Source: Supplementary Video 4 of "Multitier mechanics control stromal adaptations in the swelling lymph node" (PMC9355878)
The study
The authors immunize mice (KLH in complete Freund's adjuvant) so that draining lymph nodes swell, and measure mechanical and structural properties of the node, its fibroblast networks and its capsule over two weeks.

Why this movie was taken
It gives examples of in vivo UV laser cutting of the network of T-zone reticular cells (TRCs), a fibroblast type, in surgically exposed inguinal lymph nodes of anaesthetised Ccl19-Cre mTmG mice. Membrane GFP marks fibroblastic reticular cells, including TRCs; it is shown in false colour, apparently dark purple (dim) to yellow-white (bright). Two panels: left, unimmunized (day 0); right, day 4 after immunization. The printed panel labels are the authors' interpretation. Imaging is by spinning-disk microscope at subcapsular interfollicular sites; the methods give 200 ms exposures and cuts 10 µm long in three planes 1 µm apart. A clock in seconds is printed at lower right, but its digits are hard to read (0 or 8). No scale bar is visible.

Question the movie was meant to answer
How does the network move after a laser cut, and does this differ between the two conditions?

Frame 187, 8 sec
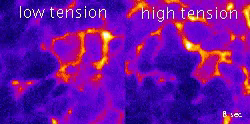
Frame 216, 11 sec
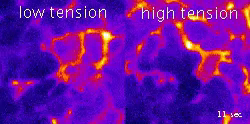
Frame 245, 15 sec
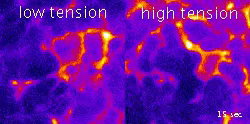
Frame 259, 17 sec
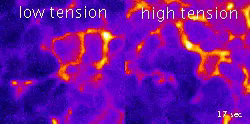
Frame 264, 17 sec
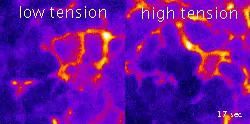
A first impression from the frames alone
The broad day 4 junction stays still for several seconds after the cut, then retracts. Seen: just after the cut (frames 145-157) the junction's border stays in place. Its edge and lower corner draw in mainly from about 8 to 15 sec, then the movement levels off. Established: passive viscoelastic recoil is normally fastest at the moment of severance and decays from there. Inference: a lag followed by acceleration suggests a second process. This could be injury-triggered calcium entry and actomyosin contraction in the junction cell, slow failure of a collagen conduit or another plane of the strand that the laser did not fully cut, or load transfer through neighbouring cells. If the movement is active, late displacement reports a wound response and not the tension held before the cut.

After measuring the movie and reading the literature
One cut cell edge waits, then retracts
After one laser cut in a swollen mouse lymph node, one end of the cut fibroblast strand springs back at once, but the large cell junction at the other end hardly moves for about 4 to 5 seconds and only then pulls in, so its movement does not look like simple elastic recoil.

When a stretched strand is cut, its ends should spring apart fastest at first and then slow. The first reader saw one end of a day 4 cut break this rule. The pixels agree, for 1 of the 4 cut ends in the movie. Its cause is untested: no marker, inhibitor, collagen image or depth stack is available.

The movie holds 145 distinct images at 0.2 s; UV glow marks the cut at 2.2-2.6 s. The border of the broad junction stays nearly still for four seconds, moves 0.3-0.6 px/s between 5 and 11 s after the cut, then slows. Fitted lags are 4.0-5.0 s in three bands, and an exponential starting at the cut fits much worse (dAIC 28-146). Three edge levels and four fixed thresholds agree. A false movie with prompt recoil, the same noise and the same bleach recovery gave lags below 0.3 s, so the method does not create the delay. Against this, the lower corner creeps from the start, one template track of it does not favour a lag, and the upper border shows none.

The other ends do not wait. The day 4 fragment moves 0.4-0.5 px/s at once and decays over 3-5 s. The day 0 fragment also starts early, with one exception in six fits. The day 0 junction creeps from the start at 0.1-0.3 px/s and then speeds up in two of four bands. In Video 3, one of three moving junctions waits 5-6 s and two do not. The published example kymograph, from another cut, shows no obvious delay. The still phase is therefore not general.

What moves late is local. The day 4 junction shrinks by about a quarter and its mean signal rises, while its far wall and nearby nodes barely shift. This could be a wounded cell drawing itself in (inference). A hidden tether giving way, such as unlabelled collagen, fits almost as well and would explain why only one end waits.

The paper describes immediate recoil followed by repositioning, scores straight-line slopes, and does not mention a delay. The nearest study, PMC9355877, cuts the same network but takes speed from the first frame and measures two points together, which would hide a one-sided delay. What remains new is this delay at one end of one cut. The paper's group difference rests on many cuts per day and is not challenged by one example. Tracking both ends separately in the raw stacks, with and without a ROCK inhibitor, would settle it.

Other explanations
1. Slow failure or slip of a hidden tether (unlabelled collagen conduit, strand in another plane, attachment of the junction to neighbours), about 33%. For: the cut spans three planes 1 µm apart and conduit carries no GFP; a tether would explain why only 1 of 4 ends waits. Against: no visible GFP bridge. Not excluded.
2. Passive delayed response of a network of several springs and dashpots, about 17%. For: other strands can pull one side late; background structures drift slowly. Against: neighbours hardly move before the border does; a single exponential from the cut is rejected on the main bands, though that rejects only the simplest passive model.
3. Measurement artefact (bleach recovery, threshold, repeated frames, focus), about 7%. For: the border is bleached by the cut and recovers; one template track does not favour a lag. Against: three edge fractions and four fixed thresholds agree, prompt synthetic recoil is recovered without lag, and the fragment in the same frames shows no lag. Movement out of the plane is not fully excluded.
4. Laser bubble or swelling holding the edge, about 3%. Against: the fragment on the same gap moves freely.

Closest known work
NEAREST, opened: PMC9355877. Same: laser cuts of this fibroblast network, 25 s movies at 0.52 s per frame, recoil curves, tension reduced by ROCK inhibitor. Different: cuts between connections and away from cell bodies, in slices; separation of two points is measured, so a one-sided delay would be hidden; speed from the first frame after the cut. No lag in the passages read; its figures and videos could not be viewed.
PMC9355878 (source, opened): immediate recoil then local repositioning.
PMC11518831 (opened): cut actin fibres in worm spermatheca; in four animals shortening continued more slowly after the initial retraction. Same: a second phase. Different: prompt retraction comes first.
PMC7771078, PMC13738708, PMC10017124 (not opened, search result only): responses to laser injury in heart cells, endothelium and fibroblast microtissue. Leads only.
LEFT AS NEW: a 4-5 s still phase at one end of one cut while the other end recoils at once.

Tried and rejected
Earlier claim that the day 0 junction starts late (fixed thresholds) withdrawn: half-level edges show early creep and a late speed-up in only two of four bands. The day 0 fragment edge in a check used the wrong rows; replaced by a check. Dense optical flow: unstable in the shrinking junction (0.44 to -0.66), not used. Flow in Video 3 suggested a general delay, but landmark tracking gave prompt and late movers plus drift. First Video 3 pass referenced to its noisy opening frame, discarded. Day 0 highest fixed threshold jumped to another structure. Bottom day 0 band (rows 80-84) is noisy (sd up to 1.2 px) because of a thin filament there. Conversion to micrometres not attempted: no scale bar.

